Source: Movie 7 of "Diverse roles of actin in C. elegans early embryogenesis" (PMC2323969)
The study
The authors film filamentous actin (F-actin) at the cortex of living early C. elegans embryos, and use RNAi to deplete polarity proteins and actin regulators to test what each does to actin organisation.

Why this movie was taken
It is one of a series in which individual genes are depleted in the same marker strain. Here the gene is par-6, which encodes a member of the anterior PAR polarity complex. The strain expresses GFP::MOE, GFP fused to the F-actin binding domain of Drosophila Moesin, so green marks F-actin-rich structures. There is a single panel, with no printed labels, clock or scale bar. According to the Methods, cortical imaging of this strain used a spinning disk confocal, 7 planes 1 µm apart every 10 s, shown as a maximum projection; that each movie frame is one such time point is likely but not stated. Which end of the embryo is anterior is not marked. Part of another object is visible at the right edge.

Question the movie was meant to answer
When PAR-6 is depleted, how is cortical F-actin organised and distributed over time in the early embryo, and how does the embryo divide?

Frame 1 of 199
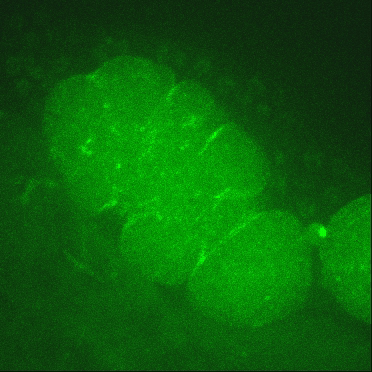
This is an early *C. elegans* embryo, and GFP::MOE reports F-actin in the cortex, the actomyosin layer under the plasma membrane that shapes the cell and builds its furrows. In normal zygotes, the sperm centrosome relaxes the nearby cortex. Actomyosin then flows toward the anterior, carrying PAR-3, PAR-6 and PKC-3, while PAR-2 and PAR-1 occupy the posterior. Ruffling becomes confined to the anterior, actin caps that half, and the zygote divides unequally. Depleting PAR-6 tests whether the anterior complex is needed to build and hold this asymmetry, and whether division then becomes more equal.

The embryo is probably still one cell, in the contractile ruffling phase. Its outline is deeply lobed, and actin-rich lines run inward from several notches but fade before crossing it, as ingressions would and complete cell borders would not. A multicellular embryo with its boundaries partly out of view is not yet excluded. Short filaments and foci are scattered sparsely over the lobed region, whereas the rounded end beside the neighbouring object is smoother and set off by a deep indentation. The cortex is therefore contracting at many sites. The small sphere with a bright spot beside that end may be a polar body, but its owner is unclear, so I leave anterior unassigned.

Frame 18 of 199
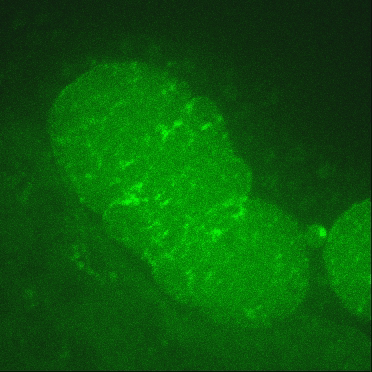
The zygote's cortex is remodelling its contractions rather than dividing. Actin-lined ingressions form, shift and dissolve within 17 frames, under three minutes if frames are 10 s apart. Lobes at the end far from the neighbour flatten first, while folds along the midsection deepen and pinch out rounded bulges. The indentation beside the opposite, smooth end outlasts them. It becomes an almost continuous actin line across the visible surface by frame 12, then breaks into patches and opens by 16, leaving notches on the flanks. This reversal makes established cell borders very unlikely and supports a single cell undergoing ruffling, with a transient, pseudocleavage-like constriction.

GFP::MOE foci and short bundles become more numerous along the far end and midsection, while the end beside the neighbour stays almost bare. Midsection bundles also drift, on average, toward the far end. Local myosin pulses probably gather this F-actin, and a pull from the more contractile side may bias its movement, much as cortical flow does in normal zygotes. PAR-6 depletion has therefore abolished neither contractility nor all directed cortical movement. No compact one-ended actin cap is visible yet, and whether one forms later remains open.

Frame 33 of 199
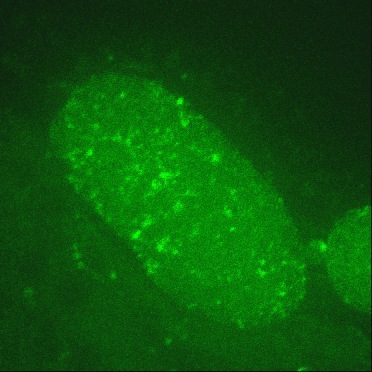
The zygote is leaving its contractile phase, as the pseudocleavage-like constriction re-forms, moves and then regresses, and the cortex relaxes into a smooth oval. After opening, the constriction re-gathers by about frame 21 as a sharp actin-rich fold on one flank. It stays deep through 25, shortens by 28 and is gone by 33. Between frames 15 and 30 the actin front at this site shifts about a tenth of the embryo's length toward the far end. Midsection patches also drift that way, at roughly a third to a half of the speed in this study's unperturbed embryo, though the two may not be staged identically. Cortical flow away from the smooth end therefore probably still occurs, but weakly. No border remains, which confirms a single cell. Cortical myosin tension has probably fallen, as it does in normal zygotes before mitosis.

F-actin itself persists as scattered foci and small clusters. Until about frame 28 they favour the far half and midsection, leaving the end beside the neighbour smooth and actin-poor, as a relaxed posterior would be. By frame 33 foci dot that end too. An early asymmetry may therefore form without PAR-6 but be poorly held, although some bias remains and depletion may be incomplete.

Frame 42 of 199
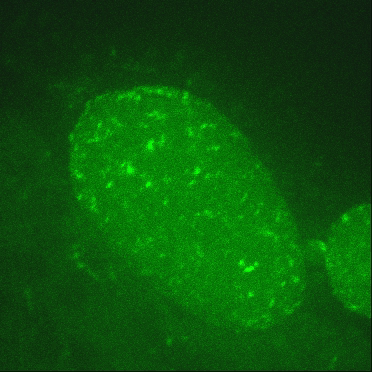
The zygote holds a quiet, unfurrowed cortex and rounds slightly, probably in the lull before cytokinesis. Over nine frames (about 90 s if frames are 10 s apart) its far end draws back and broadens while the end beside the neighbour stays put. This could be mild rounding as cortical tension redistributes, though a tilt within the eggshell could contribute.

F-actin is meanwhile redistributing. Large clusters along the midsection at frame 35 fade by frames 37–39, leaving the brightest foci mainly in the far half, where the tip gains an actin-lined rim by frames 41–42. Many clusters appear to disassemble locally as others form, so the shift need not mean sustained flow. The result resembles a weak cap, making the far end a plausible but unproven anterior.

The opposite end thins to few foci around frame 39, then regains bright ones by frame 41. Some polarity thus survives PAR-6 depletion, but without a stable actin-poor domain.

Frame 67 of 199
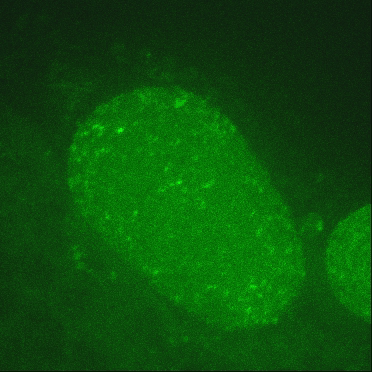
The zygote loses its one-ended actin bias during the lull before cytokinesis. Over these 25 frames (about four minutes if frames are 10 s apart) the outline stays smooth and unfurrowed. Foci in the far half fall from about twice the near half's density at frame 43 to no excess by 45–46, and the tip rim thins to fragments. The belt of cortex toward the neighbour, almost bare during ruffling, fills with foci instead. Through frames 46–60 it carries more F-actin than the far half's middle. In this study's unperturbed embryo, the anterior keeps about three to five times the posterior's focus density over this lull, and the belt behind the cap stays clear.

In normal zygotes, the anterior PAR proteins and CDC-42 take over the anterior enrichment of actomyosin at this stage [PMC3785961]. Loss of PAR-6 probably explains why the early bias fades here.

The cortex also turns over F-actin in local bursts. Two compact rods near the neighbour's side turn and shift through frames 43–46, then the larger shrinks abruptly at 47. They look comet-like, but their tracks are too short to be sure. A string of foci across the midsection at frame 55 fades by 59, and another group there at 63 has thinned by 67; without indentation, neither is yet a furrow.

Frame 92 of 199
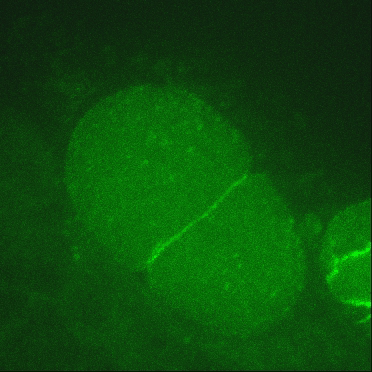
The zygote completes furrow ingression across the visible cortex, forming two cells without PAR-6. Cortical foci first fade over the whole surface between frames 67 and 73, at the midsection as well as the poles. This looks like a general change as the cell passes through mitosis, and the study's unperturbed embryo does the same just before its furrow. A diffuse F-actin band then crosses the midsection at frames 74–75 and becomes a broad belt of roughly aligned filaments with shallow flank indentations by 79. It is one thin, gently curved border by 83, about 80–90 s after the band appears if frames are 10 s apart. Spindle-directed RhoA activity probably drives this, with formin building filaments and myosin II aligning and compressing them. Astral relaxation of the poles may help, but the foci were already gone before the belt formed.

The border persists to 92 as the daughters press together, unlike the earlier reversible folds; abscission itself is not visible.

The far daughter is clearly larger, with about 1.4 times the near one's projected area, close to the ratio of about 1.5 in the unperturbed embryo. Loss of PAR-6 typically makes this division more equal, so depletion may be incomplete, or tilt may exaggerate the difference. Both daughters carry only sparse foci, with no clear difference in cortical F-actin.

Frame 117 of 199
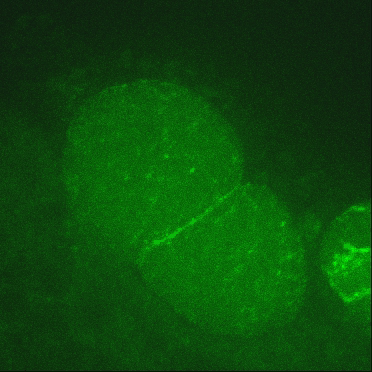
The two daughters remain undivided, probably in interphase, and are beginning to rebuild cortical F-actin after cytokinesis. Their border persists throughout these 25 frames (about four minutes if frames are 10 s apart), though it loses intensity and becomes uneven. A splayed actin patch at one end near frame 96 soon thins, probably as leftover ring actin disassembles, while F-actin remaining at the contact may support adhesion. The border tilts modestly as the daughters resettle against each other, though whole-embryo rotation could contribute.

Both cortices stay sparse through about frame 105, apart from brief foci. Brighter foci then flare and vanish within a few frames, first in the far daughter at 109 and then in the near one at 113. By 117 the near daughter carries many short filaments, and the far daughter also has scattered foci. Actin assembly therefore resumes in both cells. This fits reduced asymmetry without PAR-6, but one slightly richer near cortex does not establish a lasting difference. Neither cell has a stable cap or a furrow.

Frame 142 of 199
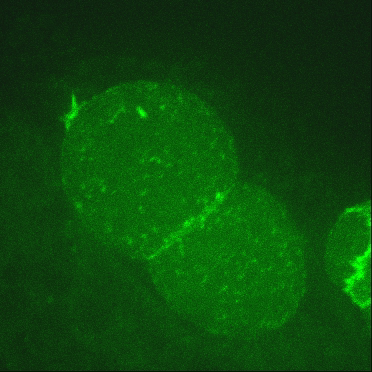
The two daughters keep rebuilding cortical F-actin without dividing, and the far one drives a compact actin comet across its cortex. A bright focus appears near one end of the border at frame 129 and stretches into a rod by 131. It then follows one continuous curved path past mid-cell at 137–138 toward the far pole, shrinking from 141 and almost stopping at 143–144. At its fastest it covers about a twentieth of the embryo's length per frame. That is roughly 0.2 µm per second if the embryo is about 50 µm long and frames are 10 s apart. Such sustained, directed travel is unlike the stationary foci that flare and fade. It resembles the actin-enriched comets this study describes in early embryos, probably driven by Arp2/3-dependent polymerization, although its cargo is unknown. Brief foci in the same part of the cell at 121–125 do not form a continuous track with it. A faint patch on the far cell's flank at 138 becomes a spiky protrusion by 140–142, possibly another comet or a filopodium-like bundle.

From about frame 130 small foci multiply over both cortices, with no cap. From about 134 the contact thickens and becomes beaded, as though F-actin is gathering there. The far daughter looks rounder, perhaps approaching mitosis, but neither cell has a furrow.

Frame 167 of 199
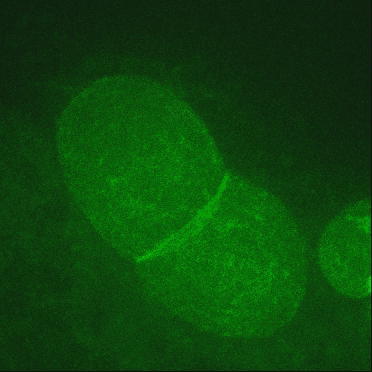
The far daughter is probably entering its second division. It stays round until about frame 163, then lengthens along the embryo's long axis by 167 and bows the contact into the near daughter. Anaphase spindle elongation along that axis would explain this stretch, but the spindle is not visible, no furrow has formed, and pressure from the neighbouring cell or a tilt could contribute. In other studies, embryos lacking PAR-3 or PAR-6 often align both two-cell spindles this way, whereas the anterior daughter in this study's unperturbed embryo stretches transversely.

Its scattered cortical foci persist to about 155, thin by 159–163 and are nearly gone by 167, much as foci faded before the first furrow. The spiky flank protrusion shrinks by 146, but a small actin-rich tag reappears at the same site at 158–160 and is gone by 162, so that patch of cortex may be repeatedly active.

The near daughter makes short-lived bright structures near its outer margin: a compact rod at 147–149, then foci that become an elongating, moving streak at 161–162, probably brief comets. It too loses most discrete foci by 165 and keeps a diffuse, fine filament mesh and its rounded shape, which may mean a slight lag, although focus could contribute. The beaded contact has smoothed into a continuous band, suggesting evenly distributed actin on the two opposed cortices.

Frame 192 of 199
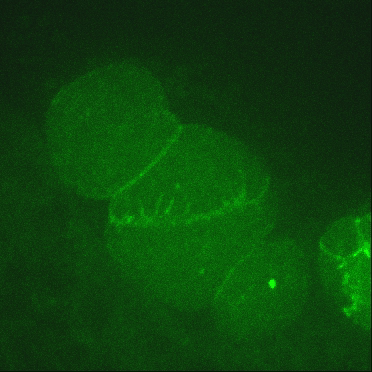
Both daughters complete their second division along the embryo's long axis, producing four cells in a row. The far daughter furrows first: its waist pinches from frames 168–169, and an actin-lined border enters from one flank at 173 and crosses it by 177. This supports my reading of its stretch as anaphase. The near daughter is notched by 172–173 and has its own border by 183–184. A lag of roughly 40–70 s, if frames are 10 s apart, is shorter than the two minutes or more between the two cells of this study's unperturbed embryo, as expected with weakened PAR asymmetry. The longitudinal far division fits loss of PAR-6, since the unperturbed anterior cell divides transversely.

The near end cell looks smaller than its sister, and the larger, far cell still divided first, so some polarity may remain, though depth could exaggerate the size difference.

From about frame 181, finger-like F-actin bundles project beside the older contact across the inner far cell, lengthening by 192. They are probably filopodia-like protrusions made as neighbours spread, but which cell builds them is unclear. Elsewhere cortical foci are sparse. A single bright focus that appears in the near end cell at 190 brightens but barely moves by 192 and may be a new comet.

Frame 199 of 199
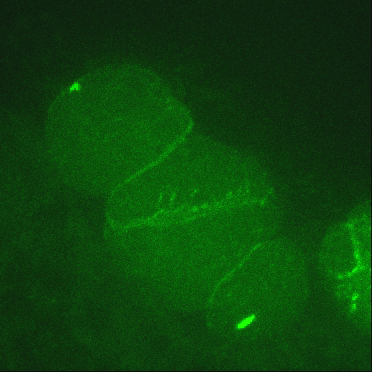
The near end cell is driving an F-actin comet through or just beneath its cortex, which strengthens my reading of the focus at frame 192. The compact spot becomes a rod by 195 and curves toward the outer margin by 199, roughly aligned with its path and moving a little faster after 195. Sustained, probably Arp2/3-dependent, assembly behind an unseen cargo would explain this better than a stationary flare. A second bright patch appears on the far end cell's flank at 198 and enlarges by 199, too late to tell comet from protrusion.

The finger-like bundles shorten and fragment, so those protrusions are transient. The older contact widens into two partly separate actin lines, perhaps the edges of a tilted interface. The far pair's border bends as its end cell bulges over its sister, probably settling after division.

The four cells remain in a row with sparse cortical F-actin and no cap. Actin can therefore still build furrows, contacts and comets despite PAR-6 depletion, while its lasting polarized distribution and the normal division pattern are impaired.

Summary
The cortex of this par-6(RNAi) zygote is a contractile network that repeatedly assembles, tightens and dismantles F-actin. From frames 1 to 28 it ruffles into reversible folds, including a deep pseudocleavage-like constriction that opens, re-forms nearer the far end and is gone by 33. Meanwhile F-actin drifts weakly toward the far half, which holds about twice the near half's focus density around frame 43. This bias is lost by 45–46, and the formerly bare cortex toward the neighbour fills with foci. Foci fade everywhere by about 73, then an equatorial belt (74–79) narrows into a border by 83, probably through spindle-directed RhoA, formin and myosin II. The daughters rebuild scattered cortical actin, mostly after frame 128. The far cell then stretches along the embryo's long axis and divides at 168–177, and the near cell follows at 172–184, leaving four cells in a row. If frames are 10 s apart, the movie spans about 33 minutes. The two rounds of furrowing are then roughly 16 minutes apart, plausible for this stage. F-actin comets travel at 129–143 and 190–199, with briefer comet-like rods at 43–46, 147–149 and 161–162.

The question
The movie answers partly. With PAR-6 depleted, cortical F-actin still forms ruffles, foci, furrows and contacts and begins to gather in one half, but the bias is weak and not held. The unperturbed embryo filmed in the same study keeps a dense anterior cap, about three to five times the posterior's focus density, until shortly before cytokinesis. Cytokinesis succeeds (74–83) and stays unequal: the far daughter has about 1.4 times the near one's projected area, against about 1.5 in the unperturbed embryo. Both daughters then divide along the long axis with a lag of roughly 40–70 s, shorter than the two minutes or more in the unperturbed embryo. They end in a linear four-cell row, unlike its transverse anterior division. The division pattern is clear. How much polarity is lost is less so, because anterior is unmarked, depletion was not measured, tilt affects apparent sizes, and one embryo is compared with one.

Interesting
1. Early ruffling leaves the end beside the neighbour smooth and actin-poor until about frame 28, and actin drifts away from it more slowly than in the unperturbed embryo; foci then invade that cortex (31–60). Symmetry may break without PAR-6 yet fail to be maintained. Confidence is moderate, since residual PAR-6 could explain the early phase and the persistent size difference. Film a par-6 null with labelled myosin, PAR-2 and centrosomes, and measure cortical flow.

2. Rod-like actin comets travel through the far daughter (129–143) and the near end cell (190–199). PAR-6 may be dispensable for Arp2/3-driven motility. I am fairly sure of both tracks, but not of the machinery or cargo, and residual PAR-6 remains possible. Deplete ARX-2 and co-label endosomes or other candidate cargo at faster frame rates.

3. Finger-like bundles project beside the older contact during and after the second division (181–192), then fragment by 199. They could help new neighbours spread or adhere, or be remnants of remodelling contact actin. Confidence in their function is low. Mosaic labelling would show which cell makes them; depleting HMR-1/E-cadherin or formin, with controls, would test their role.

